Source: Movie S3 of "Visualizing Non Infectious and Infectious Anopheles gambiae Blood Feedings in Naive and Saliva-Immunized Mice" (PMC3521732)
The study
The authors film Anopheles gambiae females biting living, anaesthetised mice, and compare bites by infected (Plasmodium berghei) and uninfected mosquitoes and on naive and saliva-immunized mice. They also follow the skin's reaction by histology.

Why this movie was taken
It belongs to the basic description of probing, the phase in which the mosquito's mouthparts search the skin for a blood vessel. The piercing part is the fascicle, a bundle of stylets that includes the labrum and maxillae; blood is drawn up a food canal. A shaved flap of back skin, still attached along one side, lies on a slide over an inverted microscope, and the mosquito bites from a small glass tube. Single view, colour video camera, no fluorescent marker; blood appears red to purple through its own colour. The mosquito's age and infection status and the mouse's immune status are not stated for this clip. No clock or scale bar is visible, and the frame interval is not given.

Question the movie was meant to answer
What do the mouthparts do within the skin during probing, and how do the surrounding tissue and vessels respond, if at all?

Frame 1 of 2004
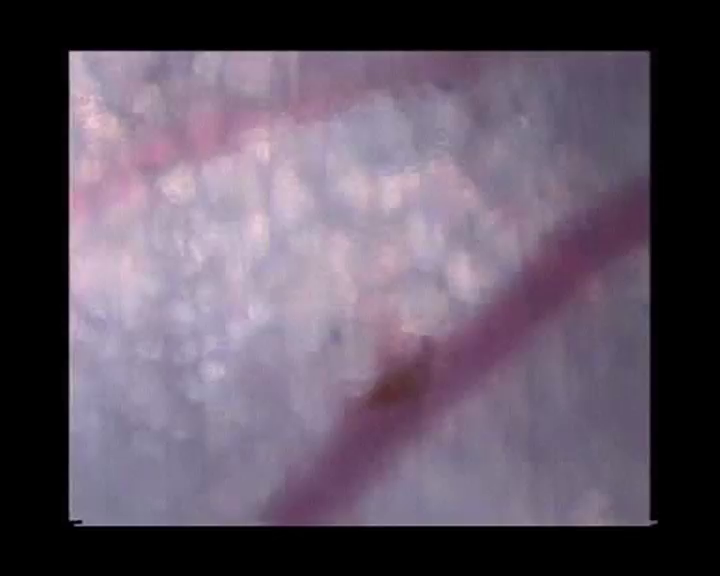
The mosquito is feeding into living mouse skin, where the dermis and the fat beneath it are supplied by blood vessels that still have their connection to the mouse through the attached side of the flap. A female *Anopheles* drives her fascicle into this tissue while the sheath-like labium stays folded outside. In other studies, the flexible fascicle bends and thrusts repeatedly until it enters a vessel or a pool of spilled blood, releasing saliva that counters clotting, platelet aggregation and vasoconstriction. The movie asks how that search proceeds here, and whether vessels constrict, leak or are torn.

At this moment a wide vessel is filled with blood, its haemoglobin giving a continuous dark band, probably a venule or small vein. A narrower, fainter vessel runs across the other side of the field, probably out of focus at another depth. The pale rounded bodies between them are probably fat cells or lobules. No fascicle can be identified with confidence. A brownish patch with a reddish fringe lies against the large vessel's margin; it could be a stylet seen nearly end-on, blood already leaked from a puncture, or pigment such as a hair follicle. One frame cannot show flow, or whether probing has begun.

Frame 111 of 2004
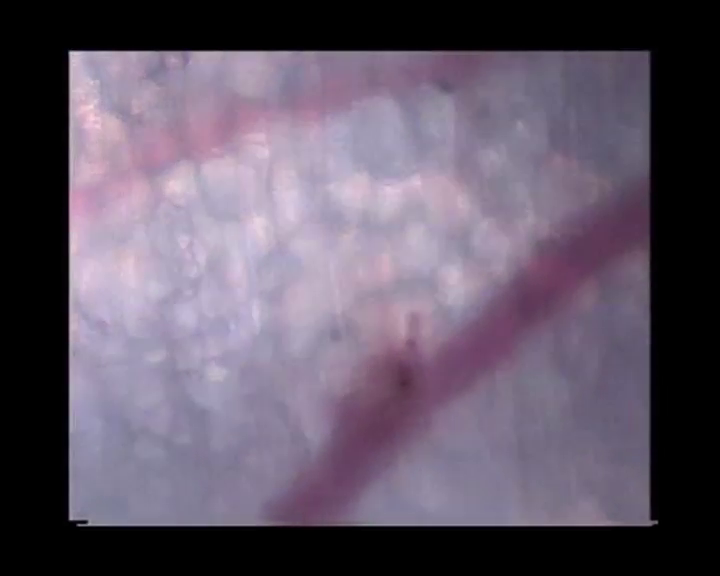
The mosquito is probably already probing beside the large vessel. The brownish body at its margin lengthens along the vessel wall and draws back several times while the surrounding fat cells barely shift, which is what a stylet bundle making short strokes would do. Over the last fifteen frames or so it shrinks to a small dark spot, so the fascicle has probably pulled back or turned toward the viewing axis. Fixed pigment is now much less likely, although a focus change late in the interval, which sharpens the fat-cell borders, may account for some of the difference. A reddish stub beside it, faintly present from early on, stands out more as a thin stem pointing away from the vessel; it may be blood or a small side vessel rather than a stylet.

Where the brown body lay, a diffuse purplish-red zone now widens the vessel's edge. It could be a little blood leaking from a damaged wall, or the wall itself uncovered or tugged by the mouthparts; I cannot tell which yet. Elsewhere the vessel stays blood-filled and about equally wide, so there is no visible constriction or collapse. Entry into the lumen and blood uptake are not shown.

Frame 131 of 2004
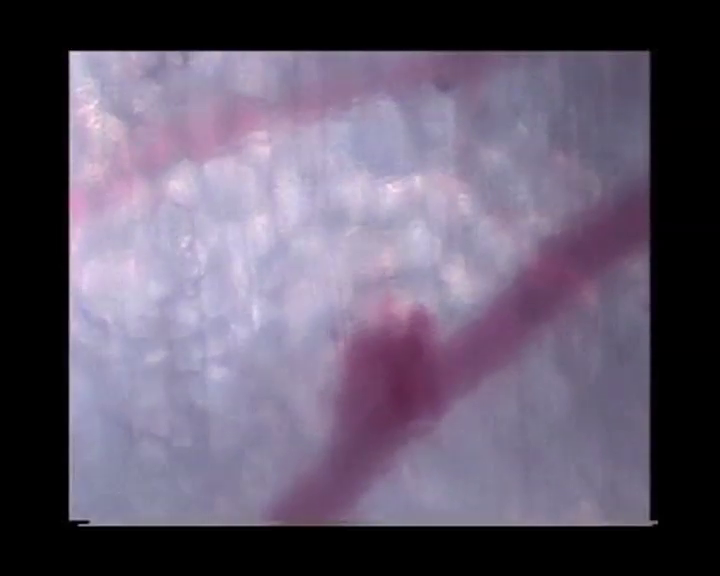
The vessel has now been breached and blood is spilling into the surrounding tissue, which settles the earlier doubt about the purplish-red zone in favour of a leak. Starting where the dark spot lay, a dense red pool swells away from the vessel into the neighbouring fat. Most of the expansion comes in a short burst, and the pool then mainly deepens in colour as its front slows. Pressure inside the vessel probably drives blood out through a stylet puncture, and the resistance of the packed fat cells then slows it. Finger-like projections at the front suggest blood entering gaps between them.

The dark spot disappears, either hidden by blood or because the stylets withdrew and unplugged the hole. The rod-like stem reddens and widens, so it may be a blood-filled track or small side vessel rather than a stylet. The main vessel stays filled without obvious narrowing, so any constriction has not stopped the leak. Whether the mosquito is drinking from the pool cannot be seen.

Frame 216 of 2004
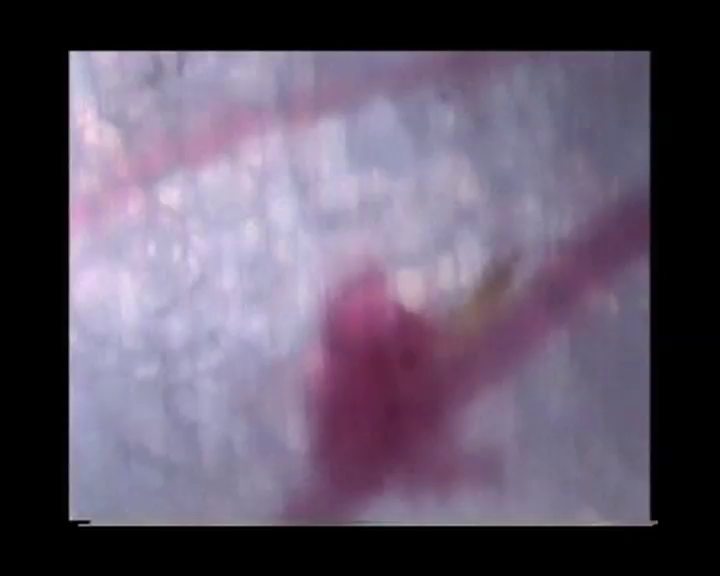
The breached vessel is still bleeding, and the spill has become a hematoma on both sides of it. The pool first thickens and advances into the fat, then its main front slows while a tongue of blood emerges across the vessel and lengthens. Blood probably follows the loosest planes between fat lobules and around the vessel wall, though a side branch filling could look similar. Rounded bodies at the front turn pink while a neighbouring one stays pale, consistent with blood seeping around or over fat cells rather than destroying them.

A yellowish-brown, elongated structure appears at the pool's edge and grows outward from it, alongside the vessel's far arm. Its colour suits stylet cuticle, and its growth away from the blood suggests that the fascicle, its base hidden in the pool, has turned to search along the other arm of the vessel. Blood uptake is not demonstrated. Continued spread suggests neither clotting nor constriction has sealed the wound, as expected if saliva suppresses hemostasis, but this clip cannot test saliva's role.

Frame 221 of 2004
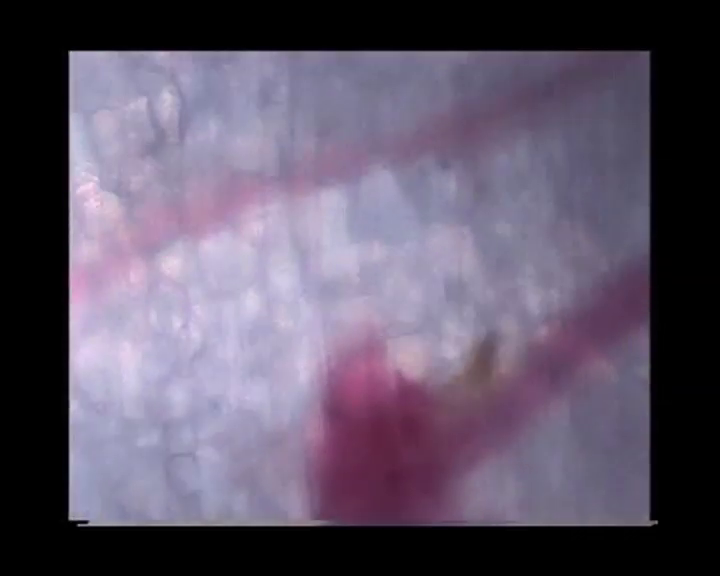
The fascicle is probably drawing back slightly beside the bleeding vessel, while the hematoma itself barely changes over these few frames. Vessels, blood pool and fat cells all shift together by about the same distance, so the slide was probably repositioned or the whole flap moved; this is not blood flow or tissue being pushed aside locally. Measured against the neighbouring pale fat cell, the pool's front has not advanced, and both vessels keep roughly their former width.

The brownish structure does not simply travel with the tissue: its free end lies closer to the pool and it looks shorter, steeper and darker. A stylet bundle retracting or tilting within the tissue would do this, which modestly strengthens its identification as the fascicle, although the sharper image of the fat-cell borders may contribute. Its base remains hidden by the pool and no uptake can be seen, so drinking remains unproven. The blood tongue across the vessel is now mostly out of view, so its spread cannot be judged.

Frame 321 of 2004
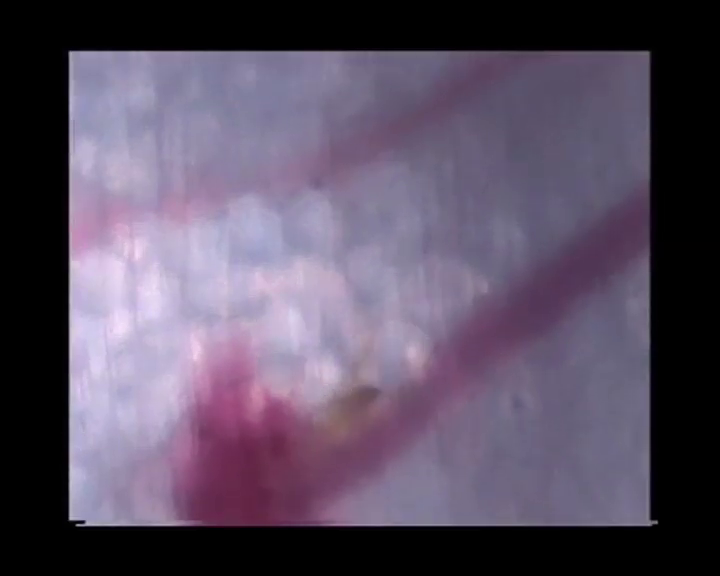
The fascicle is making a probing stroke alongside the leaking vessel: it reaches out through the fat next to the wall, holds, then pulls most of the way back. The brownish shaft roughly doubles its visible length, running nearly parallel to the vessel, then shortens to a stub with a dark tip. This exceeds the shared drift of vessels, pool and fat cells, so it is not simply the flap moving, although tilting out of focus could exaggerate the shortening. The stroke makes stylet identity much more likely.

The end that travels is the one away from the pool, while the other stays at the pool's edge, so the tip is searching away from the spilled blood.

No second leak opens along its path, and the vessel stays filled without clear narrowing. The hematoma hardly advances against neighbouring fat cells, suggesting that bleeding has slowed or that pressure has nearly balanced. Drinking is still not shown.

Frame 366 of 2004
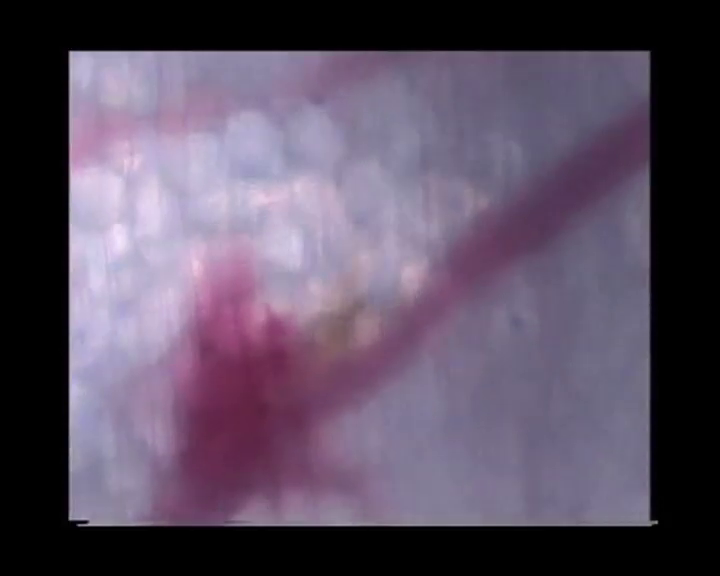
The fascicle keeps probing in short strokes beside the breached vessel, while the hematoma on the fat side has stopped spreading. Measured against the neighbouring pale fat cells, the dark tip reaches out, draws back, reaches out again, then swings steeper and fades to a blurred brown patch. It has probably pulled back or tilted to another depth to search a new direction. These movements are small, and focus also shifts, so the count of strokes is uncertain.

The whole flap slides one way and back, carrying vessels and blood together; the pool's apparent rise is this shift, since its front keeps its distance from the fat cells. The shift brings the blood across the vessel back into view as a broad dark mass with faint arms, confirming a spill on both sides, though recent growth there cannot be judged.

The vessel segment beside the fascicle looks paler, but its width stays close to that of the arm farther out, so narrowing is not established. Pressing stylets, a little lost filling or focus could explain the paleness. Drinking is still not shown.

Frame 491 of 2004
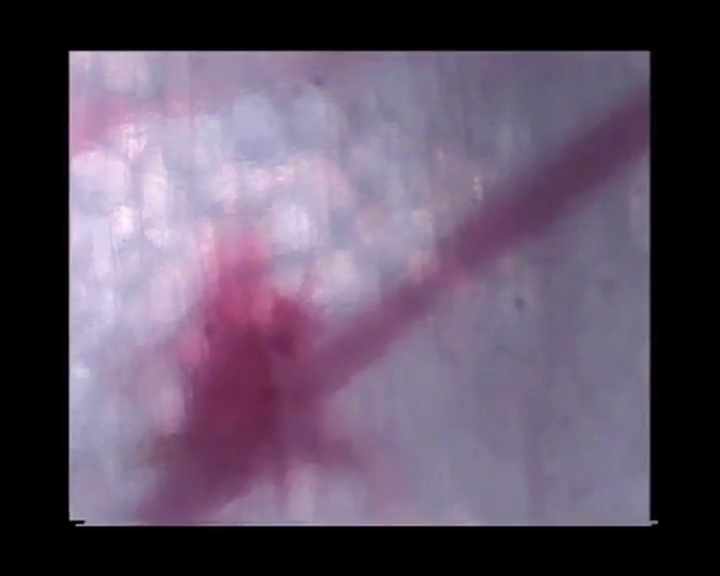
The fascicle has probably pulled out of the fat beside the vessel and is being redirected. Its brownish shaft fades early, then disappears, and pale, rounded fat cells occupy the spot with no visible track or new bleeding. At the very end, a faint brownish patch appears at the opposite edge of the blood pool. This could be the stylets coming back into view after turning, but it is too blurred and brief to be sure.

The hematoma stays nearly the same size, its main front level with the same bright fat cell. A thin red strand becomes clearer between two fat cells, either a little blood seeping along a gap or existing blood brought into focus. Bleeding has therefore slowed or is balanced by tissue pressure; clotting cannot be distinguished from this.

The vessel segment near the leak still looks paler than the part farther away, but its width differs by little more than the measurement varies. With the shaft out of sight there is thus no clear sign of stylet pressure or of local constriction; slightly reduced filling, depth or focus could explain the paleness. Drinking is still not shown.

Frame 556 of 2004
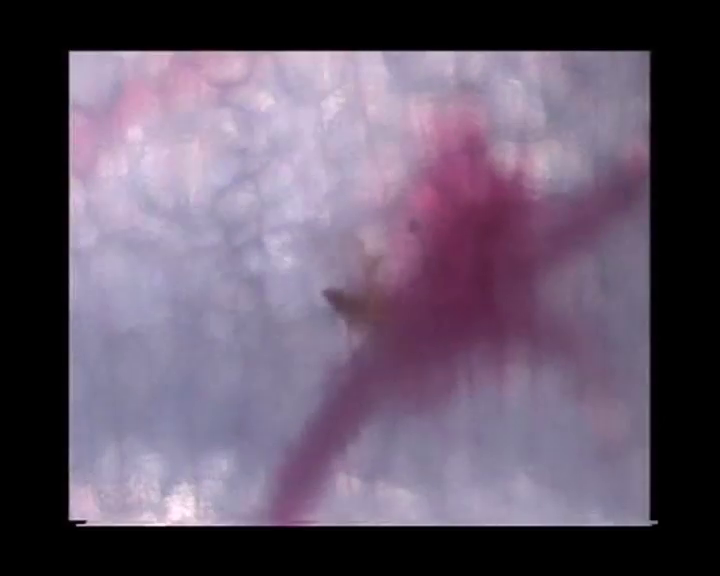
The fascicle has been redirected to the opposite side of the hematoma, and it is searching fresh fat beside the same vessel. The faint patch I was unsure about sharpens into a pointed brownish shaft that lengthens out of the pool's edge, running roughly alongside the vessel. The flap then slides, taking the shaft out of view. When it returns, its dark end points more across the fat, away from the vessel, so the fascicle has probably bent or withdrawn and re-extended in between. Its base is hidden by blood, suggesting that it passes over, under or through the pool. A fainter brown projection beside it could be another part of the stylet bundle.

The hematoma keeps nearly the same outline as the whole flap moves, and no new leak opens near the tip. The vessel, now visible on both sides of the leak, remains blood-filled, arguing against complete severing or collapse, although flow cannot be seen. Continued searching beside spilled blood suggests the mosquito has not settled to feed, but drinking cannot be excluded.

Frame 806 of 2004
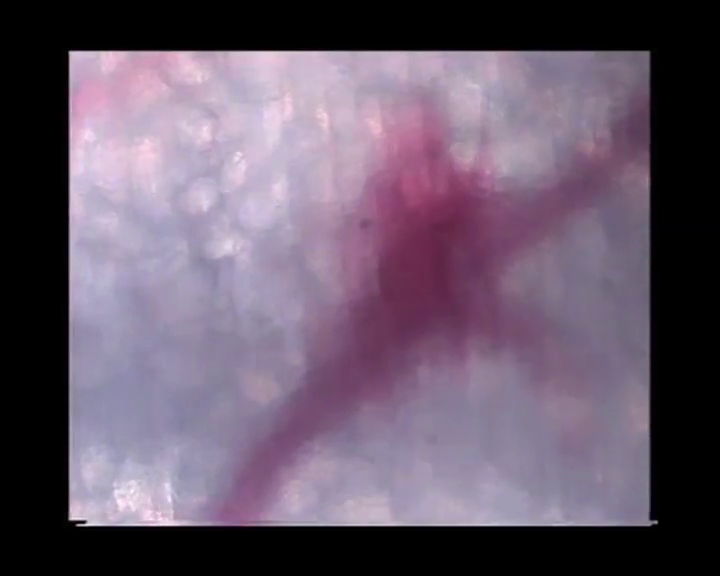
The fascicle makes several strokes into the fat from the hematoma's edge, then withdraws from view. Its tapered shaft repeatedly reaches out and draws back within the first third of the interval, each time bending and darkening as it shortens, before making its longest reach, to roughly twice its visible length. It holds there for some tens of frames, then shortens, blurs and disappears. Nearby fat cells hold steady during the strokes, so the mouthparts themselves are moving, although the final fading could include a tilt out of focus.

Two much thinner filaments leave the same base. One runs out straight at a steep angle to the shaft; the other curls along the border of a pale fat cell, at times tracing an arc over its top. Both fade when the shaft goes. The stylet bundle has therefore splayed: the broad shaft is probably the labrum and the filaments are separated stylets, perhaps maxillae. Another clip from this study also shows fine filaments spread around a broader shaft. The small dark spot next to them stays with the tissue, so it is probably not a stylet tip.

After withdrawal, a faint reddish haze occupies the vacated margin, and the adjoining vessel looks broader. Blood may be seeping into the emptied track, but the image blurs at the same time. The vessel remains filled, with no sign of progressive constriction; drinking is still not shown.

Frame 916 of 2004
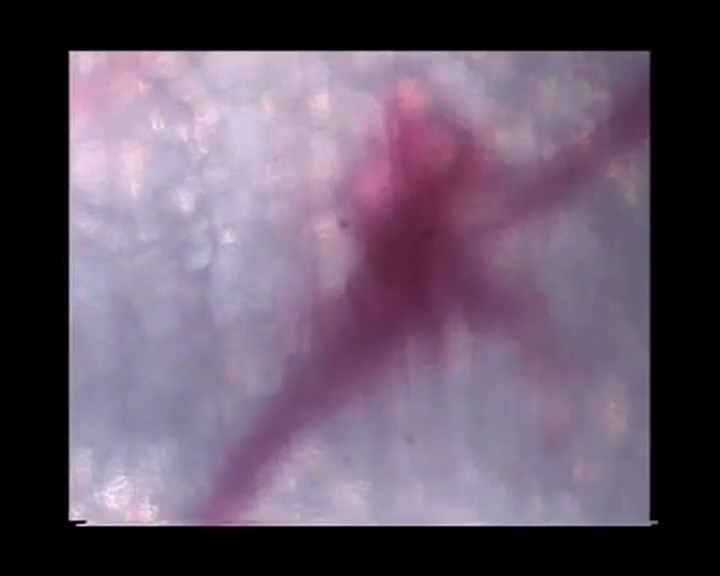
The hematoma is being reshaped at its front in the fat, by renewed seepage or by the fascicle moving beneath the blood. The pool's edge changes gradually, then faster near the end. Two or three rounded pink bodies, probably fat cells with blood over or around them, become distinct, and a darker, slightly brownish red band arches around them on the side nearer the vessel's far arm. Relative to the dark spot that travels with the tissue, the front reaches slightly farther. Blood pushed between fat cells by residual vessel pressure would fit, and so would a buried stylet bundle lying in the band; a changing focal plane could also reveal blood already there. No shaft can be made out.

Pale tissue now shows where I described reddish haze along the vacated margin, so blur is a better explanation for that haze than seepage into the stylet track.

The vessel stays blood-filled on both sides of the leak, though paler where its far arm meets the pool. The blood tongue across the vessel looks denser, with the same focus caveat. Neither feeding nor sealing of the wound is shown.

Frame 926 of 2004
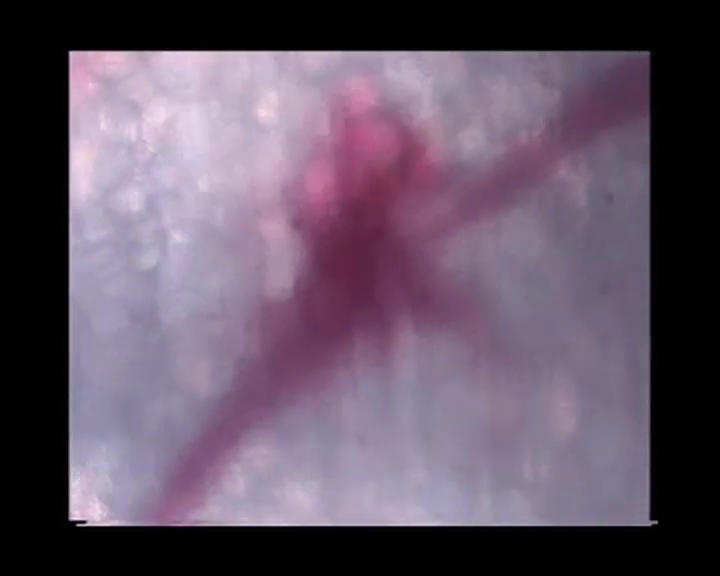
The hematoma shows no clear new bleeding over this brief interval. The whole piece of skin slides instead: both arms of the vessel, the pool and the pale fat cells move together, quickly at first and almost at rest by the end. This is the flap or slide being moved, or the mosquito tugging on the skin, rather than blood advancing.

Measured against the neighbouring pale fat cell, the pool's front stays level. The dark band arching around the pink, probably blood-covered fat cells stands out more, with a brighter red patch on its outer side, but the fat-cell borders blur at the same time, so a focus change explains this as well as seepage does. The dark spot shifts slightly less than the fat cells, so it probably lies at another depth, which weakens my earlier use of it to suggest that the front had advanced.

The vessel remains blood-filled on both sides of the leak, with no new narrowing. No fascicle can be identified, although a brownish tinge within the pool could hide stylets.

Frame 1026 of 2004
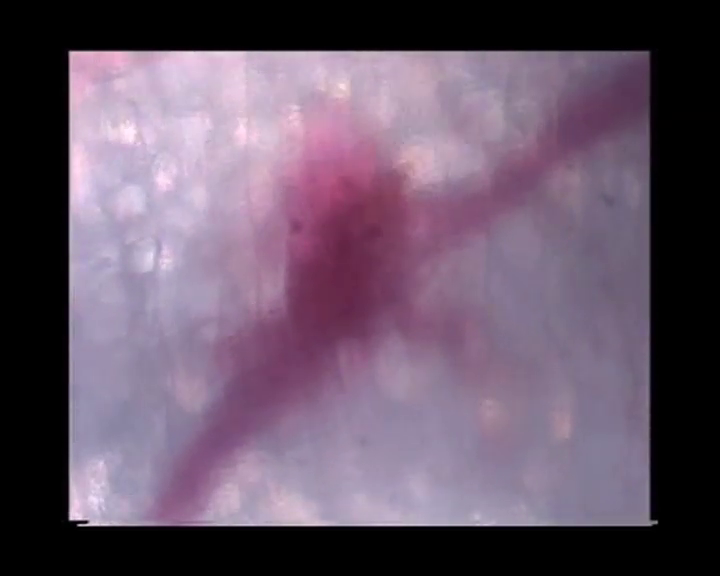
The fascicle makes another probing stroke and then withdraws, and the hematoma widens as it goes. A brownish shaft emerges from the blood between the pink fat cells and the vessel's far arm, lengthens and sharpens into a taper, holds briefly, then blurs, shortens and disappears late in the interval. A faint second filament shows briefly near full reach, again suggesting a stylet splayed from the bundle. The shaft lies where I described the dark band arching around the pink cells, so that band was probably the buried fascicle rather than seepage.

At the end, the pool covers the pale fat cell beside it and reaches the small dark spot, although its pink front has drawn back and nearby fat cells hold roughly still. Withdrawal may have let blood refill the track and spread sideways, or tugged the pool and vessel, which now curves more; focus also changes. A second dark dot, already faintly visible within the blood before this stroke, stands out more clearly now and is probably part of the tissue rather than a retracted tip. The vessel remains filled; drinking is still not shown.

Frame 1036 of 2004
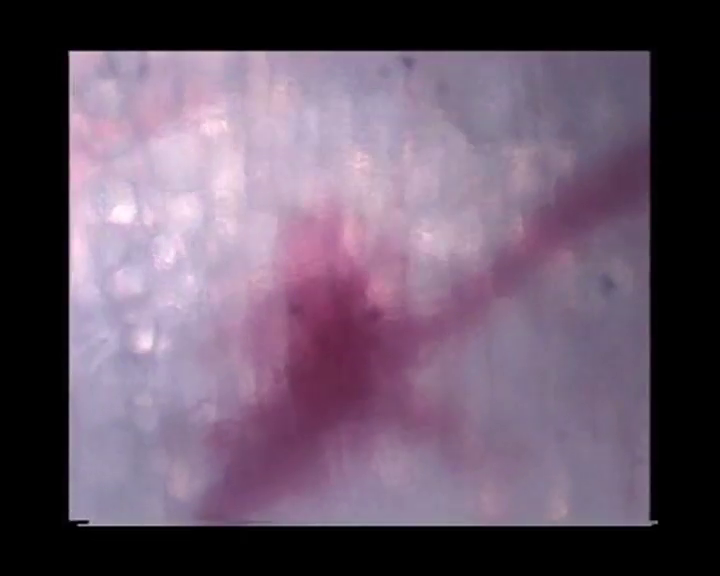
The hematoma's recent widening partly reverses, so that widening was probably not all fresh bleeding. The shoulder of the pool facing the vessel's far arm, which had a brownish tinge, is still there at first. It is gone once the whole flap has slid abruptly and come to rest, leaving pink and pale fat cells exposed beside the dark core. The fascicle, buried there after its last stroke, may have withdrawn or tilted away, letting tugged tissue and blood settle back. Blood being drawn off by the mosquito would also shrink the pool, but no uptake is visible, and the tissue may have shifted in focus.

Most of the motion is shared by vessels, pool and fat cells, so it is not blood flow. Both dark dots move with the fat cells and keep their distance from each other, as tissue features would.

The vessel stays filled in both arms, with no new leak or clear constriction.

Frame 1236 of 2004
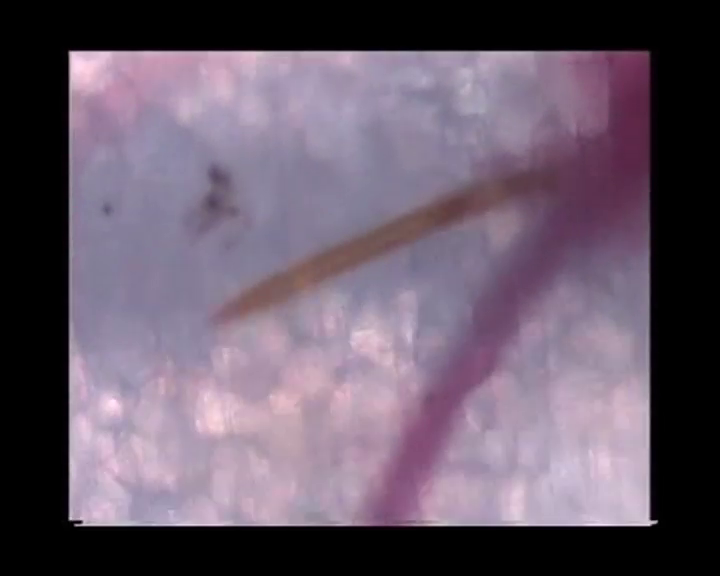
The fascicle makes its longest visible reach so far, into tissue on the near-arm side of the vessel. After a pause with no shaft in view, a brown tip pushes out from the hematoma's base and lengthens. Part of the advance happens while that area is out of view, but when it returns the tapered shaft is several times longer, bends away from the vessel, and ends with its tip free in a fat-poor strip. The later large slide of vessel and tissue together is probably the slide being moved to follow it. In the last few frames the tip draws back relative to nearby dark specks, though they may lie at another depth.

The gentle curve supports a flexible bundle that can be steered to search widely from one entry site. A reddish segment lies well back along the shaft; it could be a mark on a stylet or a little blood on or in it. The tip lies outside any visible vessel or pool, so drinking is unlikely at this moment. No blood appears around it.

The near arm remains continuously blood-filled, with no clear collapse. The pool's pink front narrows to a finger and may advance slightly, but sharper focus could explain this.

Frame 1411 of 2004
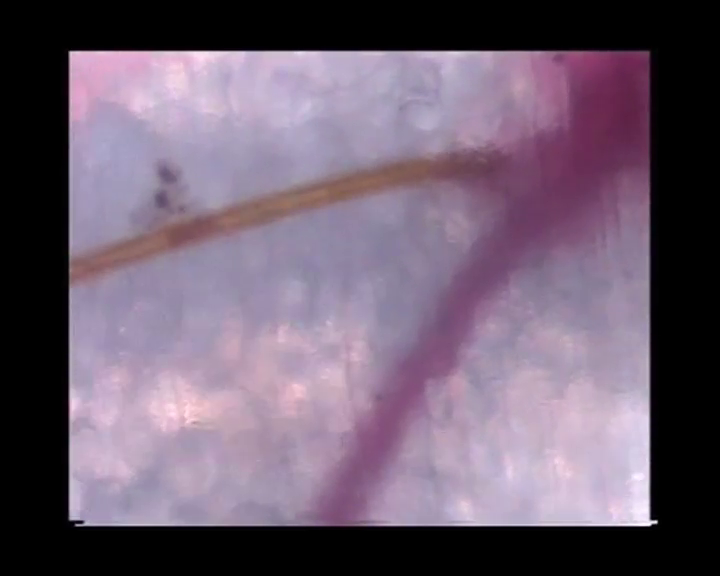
The mosquito withdraws the fascicle completely and then drives it out again along a new path, with a longer visible reach than before. Withdrawal into the blood-stained tissue by the vessel takes only about 25 frames, and a fine filament trails beyond the blunt tip as it goes, probably one stylet left protruding. The shaft then reappears as a short, sharp tip and extends past the dark specks until its tip leaves the field, taking about three times as long. Pushing through uncut tissue probably costs more than sliding back along an open track. The new track is flatter and passes closer to those specks, so the bundle has been redirected rather than pushed down the old hole.

The reddish segment on the shaft reappears about as far behind the tip as in the previous reach, and keeps moving away from the vessel while the specks hold nearly still. So far this fits a fixed mark on the stylets, showing that the advance continues, then slows. Blood inside the food canal is an alternative, but movement toward the tip is opposite to drinking. The paler line along the shaft may be the canal or a boundary between stylets.

No bleeding appears along the visible track, and the near arm stays filled without clear narrowing. More of the hematoma is visible mainly because the tissue has shifted. Whether the hidden tip has reached another vessel is unknown.

